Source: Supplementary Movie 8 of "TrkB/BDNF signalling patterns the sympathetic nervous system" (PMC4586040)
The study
The authors film living trunk slices of chick embryos to study how the primary sympathetic ganglia (PSG), which first form beside the dorsal aorta, later move dorsally, and what part preganglionic axons from the spinal cord play.

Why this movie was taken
It is one of three surgical manipulations of the ventral root (VR; the others are transection and removal). Here the VR was cut and placed at an ectopic site in the perinotochordal area. Premigratory neural crest was electroporated with an EGFP plasmid at HH stage 10, and transverse slices about 150 µm thick were cultured. Fluorescence, shown in grey, marks labelled cells and their processes. Confocal imaging in this study was typically every 5 min for 12-16 h; this movie's exact timing, stage and scale are not given. The movie opens with a drawn schematic labelled DRG (dorsal root ganglion), VR, SN (splanchnic nerve), PGN (preganglionic neurons) and PSG; the live frames carry no labels in the frame seen, and whether they match the schematic's orientation is unsure.

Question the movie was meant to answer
How do PSG cells and axonal projections behave after the ventral root is repositioned?

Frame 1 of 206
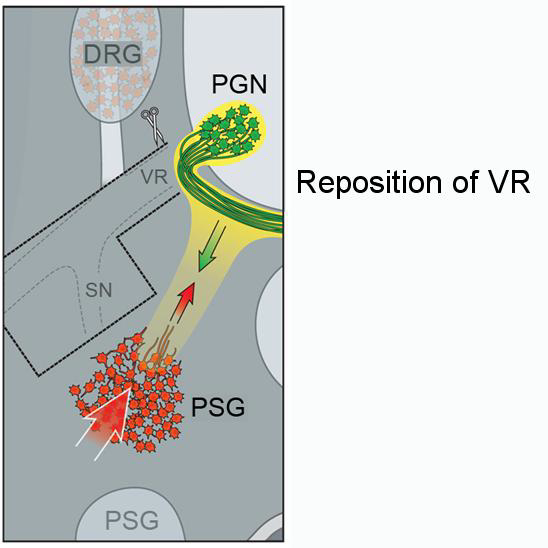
The system is the developing connection between the spinal cord and the sympathetic ganglia in the chick trunk. Neural crest cells leave the dorsal neural tube, migrate ventrally and gather beside the dorsal aorta as the PSG. Preganglionic neurons in the spinal cord send axons out through the ventral root, and PSG cells later move dorsally to meet them.

The experiment asks whether those axons direct that move. If they do, probably through a secreted attractant, then shifting the root toward the notochord should redirect PSG cells and their processes. If the PSG follows a fixed tissue path, it should keep to its usual route or stall.

No living tissue is visible yet. This opening drawing shows the normal root and splanchnic nerve route cut out (dashed outline) and the PGN axons bent medially under the cord. A shaded zone fading from them toward the PSG suggests a graded cue. Arrows show axons and PSG processes approaching each other and the ganglion leaving its original periaortic site, so this is the authors' interpretation, still to be tested against the live frames. EGFP was targeted to premigratory crest, so labelled fibres at the root could be crest-derived glia, such as the boundary cap cells known to sit at motor exit points (PMC2131750), or preganglionic axons if the electroporation also reached the rest of the neural tube.

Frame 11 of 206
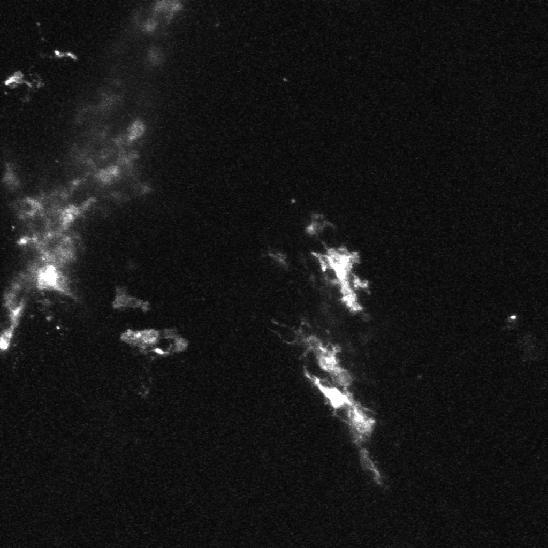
The slice now gives its living baseline: neural crest derivatives have already sorted into separate groups, so the main ventral migration is probably over. One population forms a long, loose stream of cells, plausibly DRG crest and Schwann cell precursors left along the nerve route. Apart from it, brighter cells pack into two elongated clusters, the better candidate for the PSG, though without labels or confirmed orientation this is provisional.

The longer cluster has ragged edges and fine processes at the end nearer the stream, and tapers to a slender extension at the other. Such protrusions suit cells exploring their surroundings, but one frame cannot show whether they are advancing or whether they are axons or migratory protrusions.

The repositioned root cannot be identified: it may be unlabelled, or may simply lie outside the field. Electroporation is mosaic, so dark gaps may hold unlabelled cells. Attraction would predict cells and processes shifting consistently toward the ectopic root; that is still untested.

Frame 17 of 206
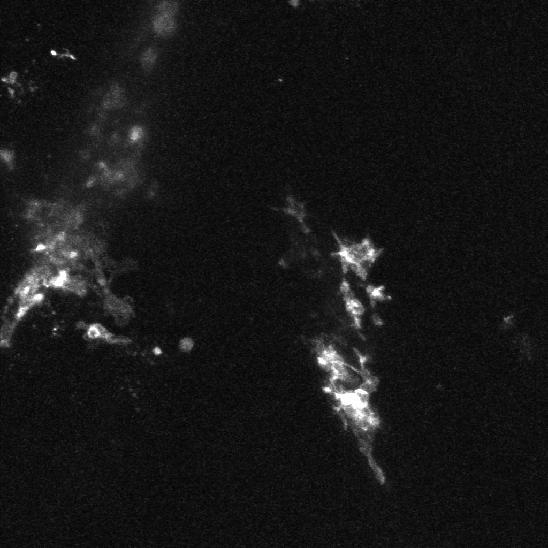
The neural crest cells are motile and the candidate PSG is loosening, but the group as a whole has not shifted toward a new site. A faint cell at the tip of the smaller cluster stretches away, stays linked by a thin strand, then separates. Behind it the cluster opens into smaller units, with a few cells splitting off on the opposite side. The longer cluster withdraws the fine processes that faced the stream and broadens, sending out new ones on its other flank while its tapered end stays put. Such quick turnover suits actin-driven exploration better than stable axons, and without consistent direction it does not yet show attraction.

The isolated cells between the populations move the other way: one elongates and pulls back toward the stream, and a dimmer neighbour spreads until it meets the stream's edge. Contact or a local cue could draw them. The round body and bright speck left behind stay still, perhaps a dying cell and debris.

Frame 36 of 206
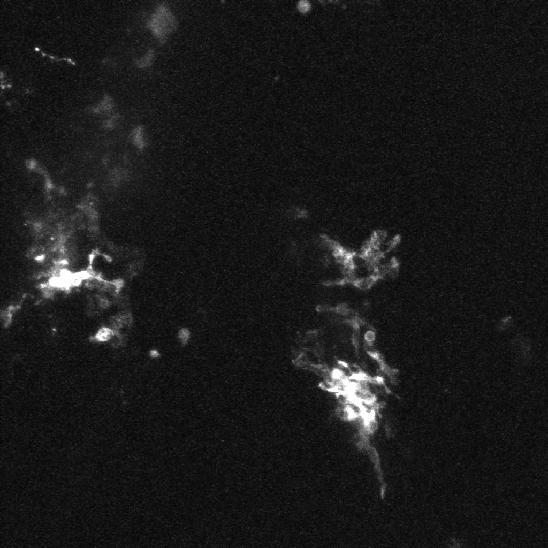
The leading PSG cells are probing their surroundings without yet advancing. The authors' label, "short dynamic extensions from lead cells", supports the PSG identification and places these cells on the flank facing the stream. The faint lead cell stretches a process toward the stream, then retracts to a small, dim body near its starting point (or partly leaves focus), so its earlier separation did not begin sustained migration. The upper PSG cells extend and withdraw blunt processes in several directions around a nearly fixed centre, as expected if protrusions sample cues before one direction is stabilised.

Cells below them elongate and align with the longer cluster, opening a gap above, so PSG subgroups exchange members. That cluster extends a bulb-tipped process on its far flank, loses it, then spreads faint processes toward the stream, perhaps an early bias. Meanwhile the stream cells compact, and a thin, beaded process lengthens beyond them, plausibly a neurite of unknown origin.

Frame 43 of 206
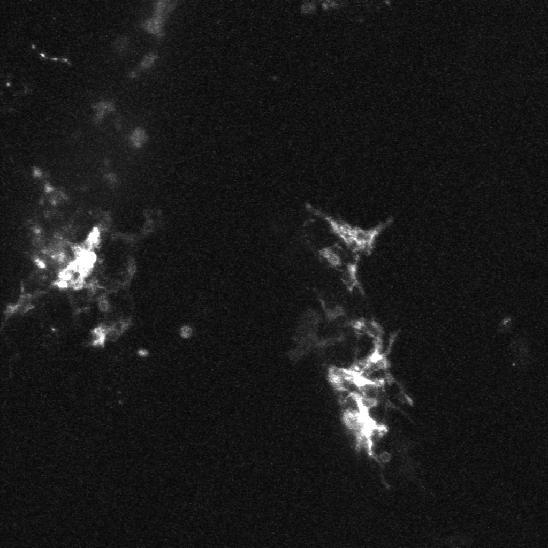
The leading PSG cells switch from probing on all sides to a polarised form, the first hint of an advance. They first draw their many blunt processes into a compact knot, then stretch. The front cell ends with two tapered processes and its body slightly farther from the longer cluster, while two partners trail behind. One process reaches where the faint lead cell was before it dropped from view, so that cell may have left focus or been met. The other points away from the stream, suggesting that competing protrusions have narrowed to two, without a single cue winning yet.

Behind them, the small rounded cell stretches into a chain that joins the longer cluster. This cluster lengthens at both ends, its bright cells filling the base of the shrinking tapered extension, so the PSG is spreading rather than moving together. A faint cell stays flattened on its stream-facing flank.

In the stream, the brightest cell withdraws its forked process and turns, while a faint neighbour reaches toward the PSG. The beaded neurite no longer lengthens.

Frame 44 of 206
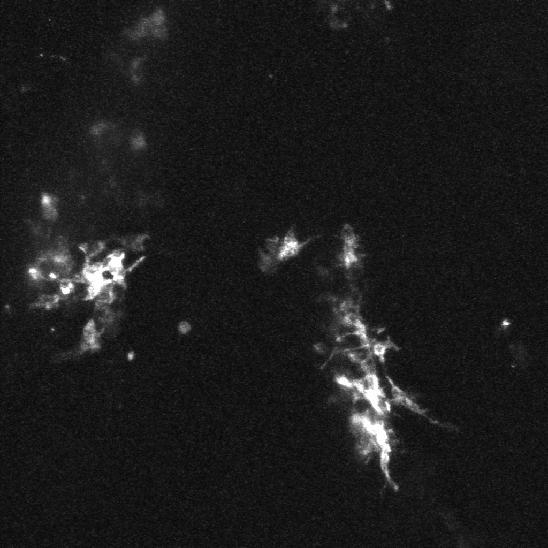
The PSG's leading group has broken up, and one cell has probably advanced toward the stream. The two-pronged front cell is gone. In its place one cell sits well out on the stream side, with a broad, faint veil facing the stream and a thin process trailing toward the ganglion, the usual polarity of a crawling cell. A second, spindle-shaped cell stays above the cluster. The cells changed too much for one ordinary interval, so the movie skips time here, and neither speed nor identity is certain. The still rounded body argues against slice drift.

Direction remains split. The longer cluster fills the gap behind the spindle cell, but also sends a much longer, tapering process from its far flank and a thicker one from its tail. If the schematic's orientation holds, the stream lies on the side of the original nerve route and the ectopic root on the opposite, medial side, so the lead cell is not obviously answering the ectopic root.

In the stream, the faint reaching cell has withdrawn or left focus, while the brightest cell spreads and a straight process now points toward the PSG.

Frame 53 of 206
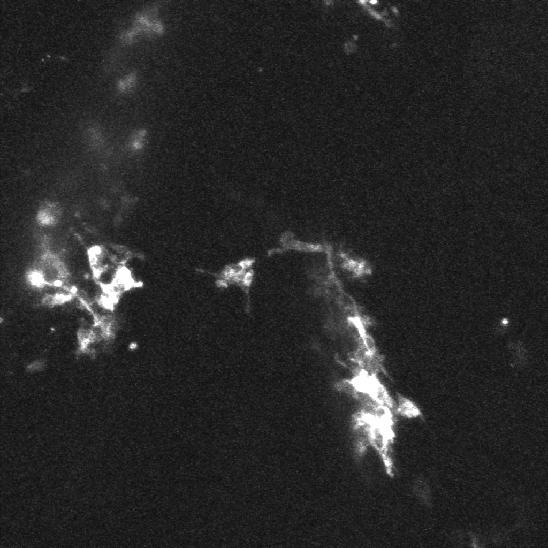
The PSG's advance toward the stream now looks directional and involves more than one cell. The lead cell draws in its broad veil, stretches along its line of travel, then pulls up its rear and compacts closer to the stream with a thin process still ahead. This is the extend-and-contract cycle of a crawling mesenchymal cell.

Behind it, the spindle cell rounds briefly and a long process reaches the same way. By the end that process and the bright spindle body are separate, so it belongs to another cell, either one that overlapped the spindle cell or a daughter. The longer cluster extends a thin strand up to the process, so a continuous bent path forms. Followers may be using contact with the lead cells as a track, or each may be reading the same cue.

On the far flank, the long process collapses into a compact cell beside the cluster, which weakens the earlier picture of divided direction. The main cluster has barely moved. The bias runs toward the stream and the original nerve route. Meanwhile a labelled strand is entering from the dorsomedial edge, where the schematic puts the displaced root. Attraction to that root therefore does not explain this advance; stream cells or cues left along the old route could, although the stream's own straight process has withdrawn.

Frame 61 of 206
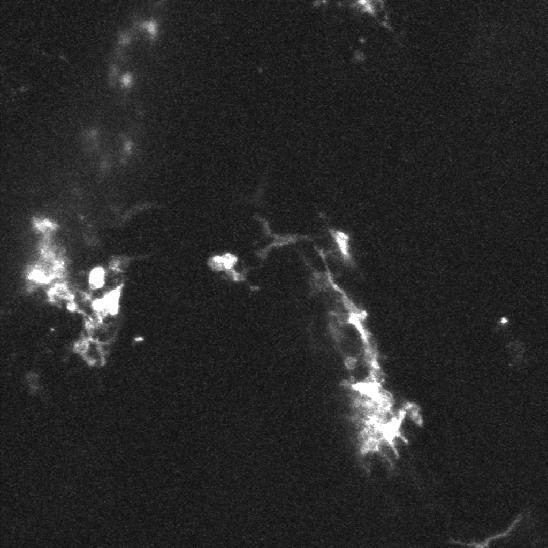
The PSG's advance now continues mainly through its processes. The cell that parted from the spindle body becomes a faint, branched arbor: it retracts briefly, then extends a thin process that forks. One branch comes close to or touches the lead cell, while another veers away, as expected if branches test alternative routes before one is stabilised. The path back to the main cluster thins into a strand, and the bright spindle body left beside it elongates. The arbor looks more neurite-like than the earlier blunt protrusions, but could still be a stretched migratory cell.

The lead cell gains little ground. It stretches toward the stream, rounds up abruptly into a smooth bright ball beside a fainter, flatter body, then lengthens into a lobed form, consistent with a pause, contact with the branch, or mitotic rounding; no division is resolved.

The main cluster stays behind, exchanging its tapered tail for many short processes, and the far-flank cell rounds, then re-extends as a hook against the cluster. On the stream side, a faint process lengthens toward the PSG and persists, giving the first hint of reciprocal approach, though its identity is unknown.

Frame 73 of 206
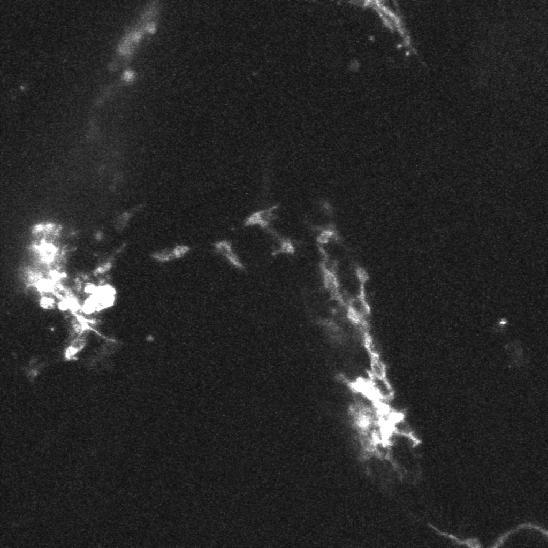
The PSG's advance has become a loose relay of migrating cells. The lobed front body first spreads into three arms, then resolves into separate spindles, the foremost clearly nearer the stream. The bright ball seen earlier stretches into two of these spindles and its fainter neighbour forms the third, so a recent division of the lead cell is plausible, though tight overlap remains possible. The bridges between them persist before parting, so followers may use brief contacts for guidance while also reading a shared cue.

The branched arbor proves to be a migrating cell rather than a stable neurite: it breaks from its link to the cluster and shortens into a small cell, which joins a neighbour behind the front. Meanwhile the main PSG draws out into two slender chains from a base that stays put.

A stream process briefly reaches toward the front cell, then retracts, so no stable meeting is visible. The bright stream cells pull in and round up, perhaps for division or from stress. Elsewhere, a thin process extends toward the cluster's base. The opposite labelled strand lengthens ventrally and splits at its tip; its position makes it a good candidate for outgrowth from the displaced root, if the schematic's orientation holds.

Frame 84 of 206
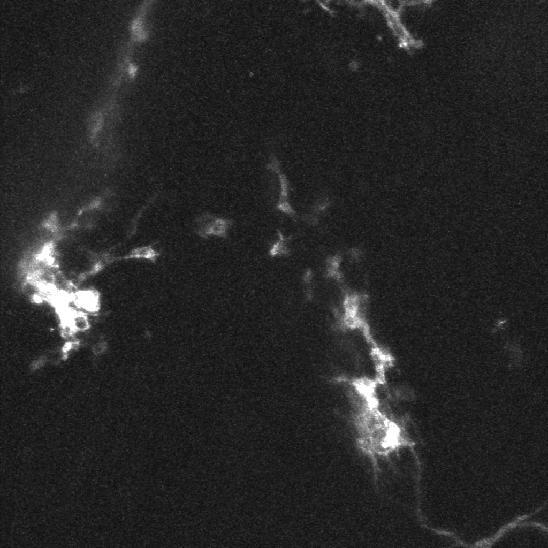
The PSG's advance now reaches apparent contact with the stream. The foremost cell stretches a thin process ahead, draws its body forward and compacts. A stream process lengthens to meet it, and the two form a continuous strand that persists while its side branches thin or separate. Such contact could anchor the cell or give it a track, but fusion or a synapse cannot be inferred, and overlap in depth remains possible.

The second cell touches the leader's rear, lets go and still moves forward before rounding up, so steady contact is not required. Not every follower commits: the next pair parts, one cell stretching off at a steep angle to the route. The main PSG's two chains collapse into one thicker, broken chain, leaving isolated cells ahead of a fixed base.

A long, thin process now links that base to the fibre beyond it, more like an axon than a migrating cell, though its origin and growth direction are unclear. The reciprocal approach fits mutual attraction, but it takes place on the stream side, away from the strand that probably marks the displaced root, which holds its position.

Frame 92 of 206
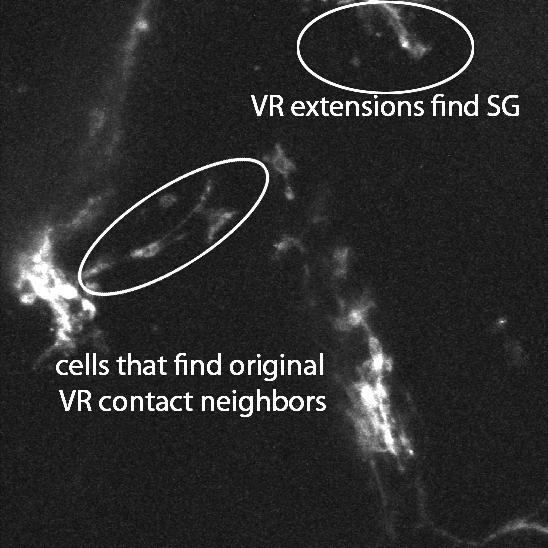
The lead PSG cell now appears to serve as an anchor for its followers. Still joined to the stream, it briefly forks on its rear side and sends a process back toward the second cell, which has meanwhile stretched a broad veil forward. The two form a continuous bridge, then partly let go: the second cell becomes a separate triangle while the leader's thin process lengthens past it. Such contacts could relay position or traction, though the second cell gains little ground. A small round body left near the veil's former tip is of unclear origin.

The authors' labels place the original VR near the stream and mark the opposite strand "VR extensions find SG", supporting its reading as outgrowth from the displaced root. That strand barely advances and has no visible ganglion contact yet. However, the cell that had veered off shifts its body slightly toward it, possibly responding to a second target.

The main PSG draws into parallel strands, sending another thin process from its base, away from the front.

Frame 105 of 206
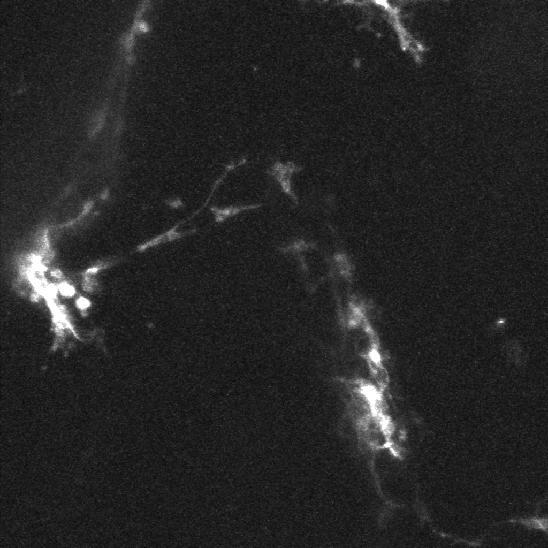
The lead PSG cell is now recruiting or probing for neighbours over a longer range, while its body stays near the original VR with a faint strand still linking it to the stream. Its thin rear process first sprouts a side branch that touches the second cell. That contact then lets go, and the main shaft lengthens until its tip nears the cell that had veered off.

The approach looks two-sided but unstable: the veered cell sends a process toward that tip, then withdraws it into a compact wedge, while the freed second cell extends a thin spike back toward the rest of the PSG. Repeated touch-and-release, probably driven by actin, fits the authors' label that cells finding the VR contact neighbours, but no follower has yet been drawn forward.

The VR extensions splay slightly at their tips with little advance and no ganglion contact. In the main PSG, one basal process ends in a small branched tip resembling a growth cone, while the link to the distant fibre fades in part, perhaps by retraction or leaving focus.

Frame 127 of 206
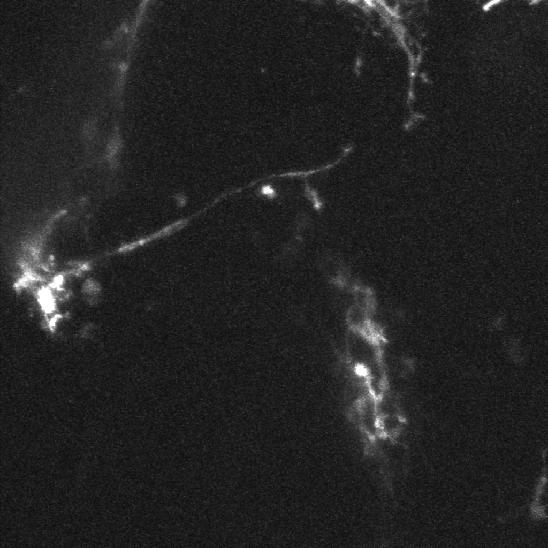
The lead PSG cell's contact with the veered-off cell has become the base for a longer bridge toward the repositioned VR extensions. Its process first meets that cell and holds on, unlike the earlier touch-and-release, while the shaft straightens as if under tension. A small branch then probes past the contact, pulls back and extends much farther, leaving the veered cell as a slim spindle hanging from the strand. The outer segment could belong to either cell, or be an axon using them as a track.

The VR extensions, barely advancing before, now send a beaded process with a branched, growth-cone-like tip toward this strand. Both sides advance most late in the interval, suggesting mutual attraction, but a clear gap remains.

The second cell rounds up brightly, perhaps dividing or dying, so not every follower joins. The main PSG is still far from the VR, but its body, fixed until now, begins to shift dorsally, its midpoint moving by about a sixth of its length while cells beside it move much less. Its basal processes and the distant fibre withdraw or leave focus, so the link I called axon-like was not stable.

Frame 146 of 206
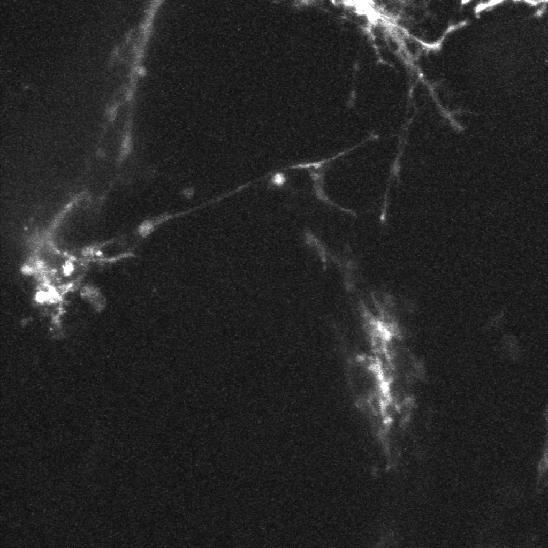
The repositioned VR extensions and the PSG's lead cells are now closing on each other, with the first touch between them. The growing VR process forks: one arm reaches the outer tip of the bridge and appears to join it twice, letting go each time and thinning away by the end. The other arm passes the bridge and keeps growing toward the ganglion, so the branch heading for the PSG is the one kept. Farther back, the VR extensions sprout another branch that veers away, so guidance remains exploratory.

The veered-off cell broadens into a triangle on the strand, then lowers a long new process toward the growing VR tip. A narrow gap there and a reopened one at the bridge tip remain. The approach fits mutual attraction better than chance growth, though depth overlap could mimic the touches.

The lead cell draws its rear into a compact body facing the bridge, and its link to the stream thins, while the stream sends out a new process. In the PSG, looping strands condense into one dense core that shifts slightly dorsally and medially, toward the VR, and a slim cell now leads toward the veered cell. The second cell is still a single round body, making death likelier than division.

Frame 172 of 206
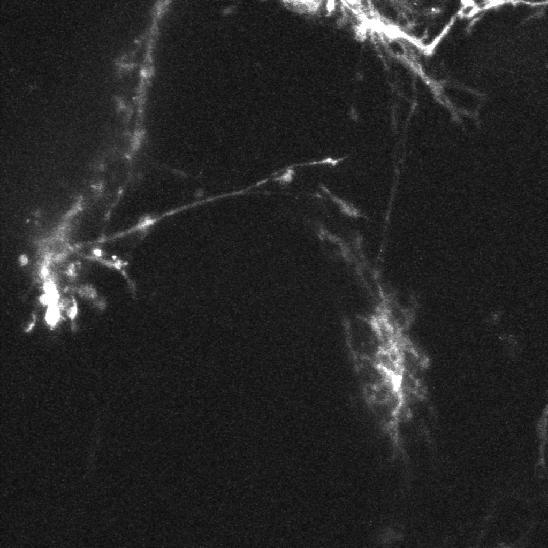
The repositioned VR now appears to have made contact with the ganglion, supporting the earlier suggestion that the growing VR process was heading for the PSG itself. Its tip advances slowly at first, then about two and a half times faster, along the flank of the slim leading PSG cell, and merges with the ganglion's apex. The PSG's leading edge stretches up to meet it, while the core opens into a branched meshwork but stays nearly in place. A second, fainter VR process seems to run beside the first, perhaps using it as a track.

The veered-off cell largely lets go of the bridge, becomes a spindle and touches the VR shaft more than once, with a small gap reopening each time. The bridge, having lost this anchor, withdraws its outer tip, although its link to the stream strengthens. The authors' label says the extensions "meet and are maintained", printed before any lasting contact, with arrows at the bridge tip, the veered cell's process and the slim PSG cell. By the end it fits the VR–PSG contact best. Mutual attraction or adhesion is plausible, but overlap in depth remains possible. The rounded second cell turns dimmer and irregular and puts out a small round bud, as a fragmenting cell would.

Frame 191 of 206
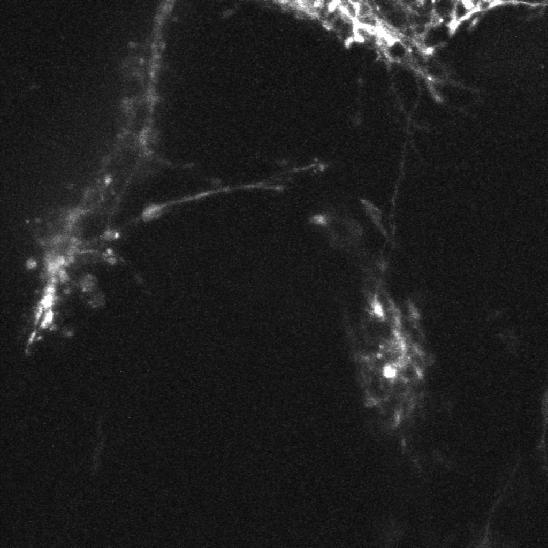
The VR–PSG contact is being maintained rather than withdrawn: the VR shaft persists across the gap and still runs, faintly at its lower end, into the ganglion's apex. Contact may stabilise this process. The splayed VR extensions beside it, which have no visible partner, thin into fine loops and their bright tips draw back, though faint ends still reach about as far. The shaft also sprouts short side branches near its VR end. The veered-off cell now lies against the shaft, so its earlier brief touches have become a closer association, though depth overlap remains possible.

The PSG's main body gains little further ground. Its meshwork tightens into an oval with two bright, compact bodies, and the slim leading cell loses its stretched form and gathers into a bright spot, as expected if cells round up or reaggregate, though death of some is possible.

The lead cell gathers into a teardrop-shaped body, its bridge forks and retracts slightly, and its link to the stream thins again, so that strengthening was temporary. On the bridge, the second cell breaks into several small round bodies, most consistent with cell death. The stream's bright cells thin and its side process breaks into beads, possibly degeneration.

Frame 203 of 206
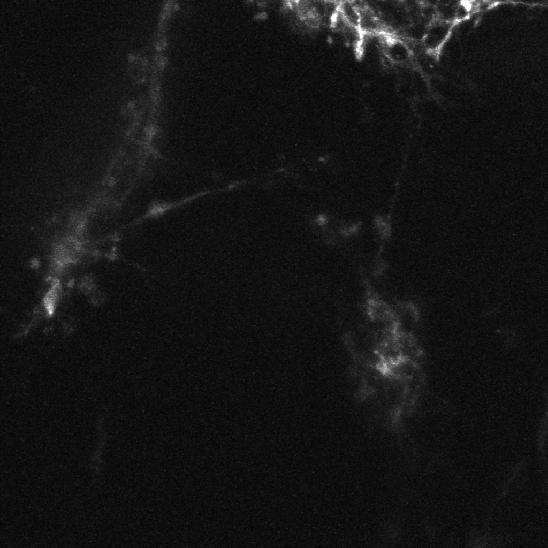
The VR–PSG link outlasts the side connections, supporting selective maintenance of that contact. The VR shaft is thinner and fainter but still reaches the veered-off cell; beyond it, separate faint segments lead to the ganglion's apex, so continuity there is less sure. The veered-off cell, flat against the shaft before, first sends a short arm toward the rounded former leader of the PSG, then compacts into a small body on the shaft, which strengthens the case for adhesion. The faint veil beside the rounded leader condenses into a separate spot, so division, fragmentation or a neighbour coming into focus are all possible.

The lead cell's bridge now loses its fork. Its outer part is reduced to faint beads, some left from the broken-up second cell, while the inner shaft persists and the cell body slims. This may be withdrawal of an unpartnered process, or simply loss of visibility.

The PSG holds its position. The upper of its two compact bodies fades into a dimmer meshwork and the lower is reduced to a patch. Almost everything dims together, including the empty background, and the VR end fades least, so imaging loss, focus or declining health may explain much of the change. The contact is maintained here without pulling the ganglion visibly closer.

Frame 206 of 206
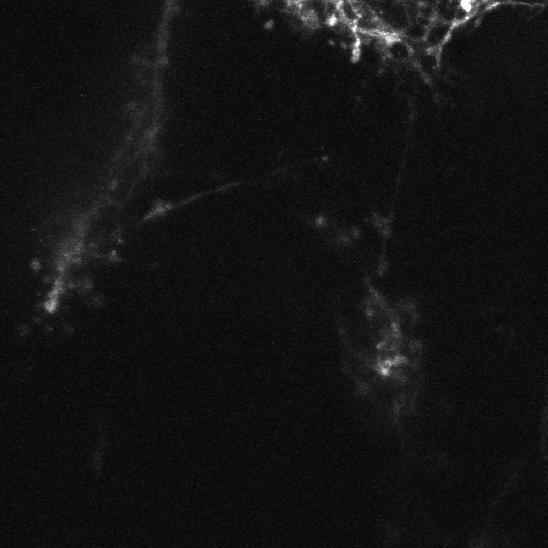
The VR–PSG link persists to the movie's last frame, but only as a very faint thread. The shaft still crosses the gap beside the veered-off cell, which opens slightly from its compact form, and the ganglion's apex narrows to a point facing the shaft. Continuity at either end is hard to trace in this dim signal, so the association looks maintained, but neither adhesion nor a synapse is proven.

The lead cell contracts its rear into a short, tapered tail, leaving a clear gap where its thin link ran to the stream, probably by detachment and actomyosin-driven retraction, although a link this thin could also have faded from view. Its bridge remains a faint, interrupted strand reaching its distal speck.

The stream's brightest cell shortens and loses its trailing process, while the PSG holds its place. Individual cells and processes have thus linked up with the repositioned root, and the ganglion's body has shifted only modestly toward it over the whole movie, without showing which molecule guides them.

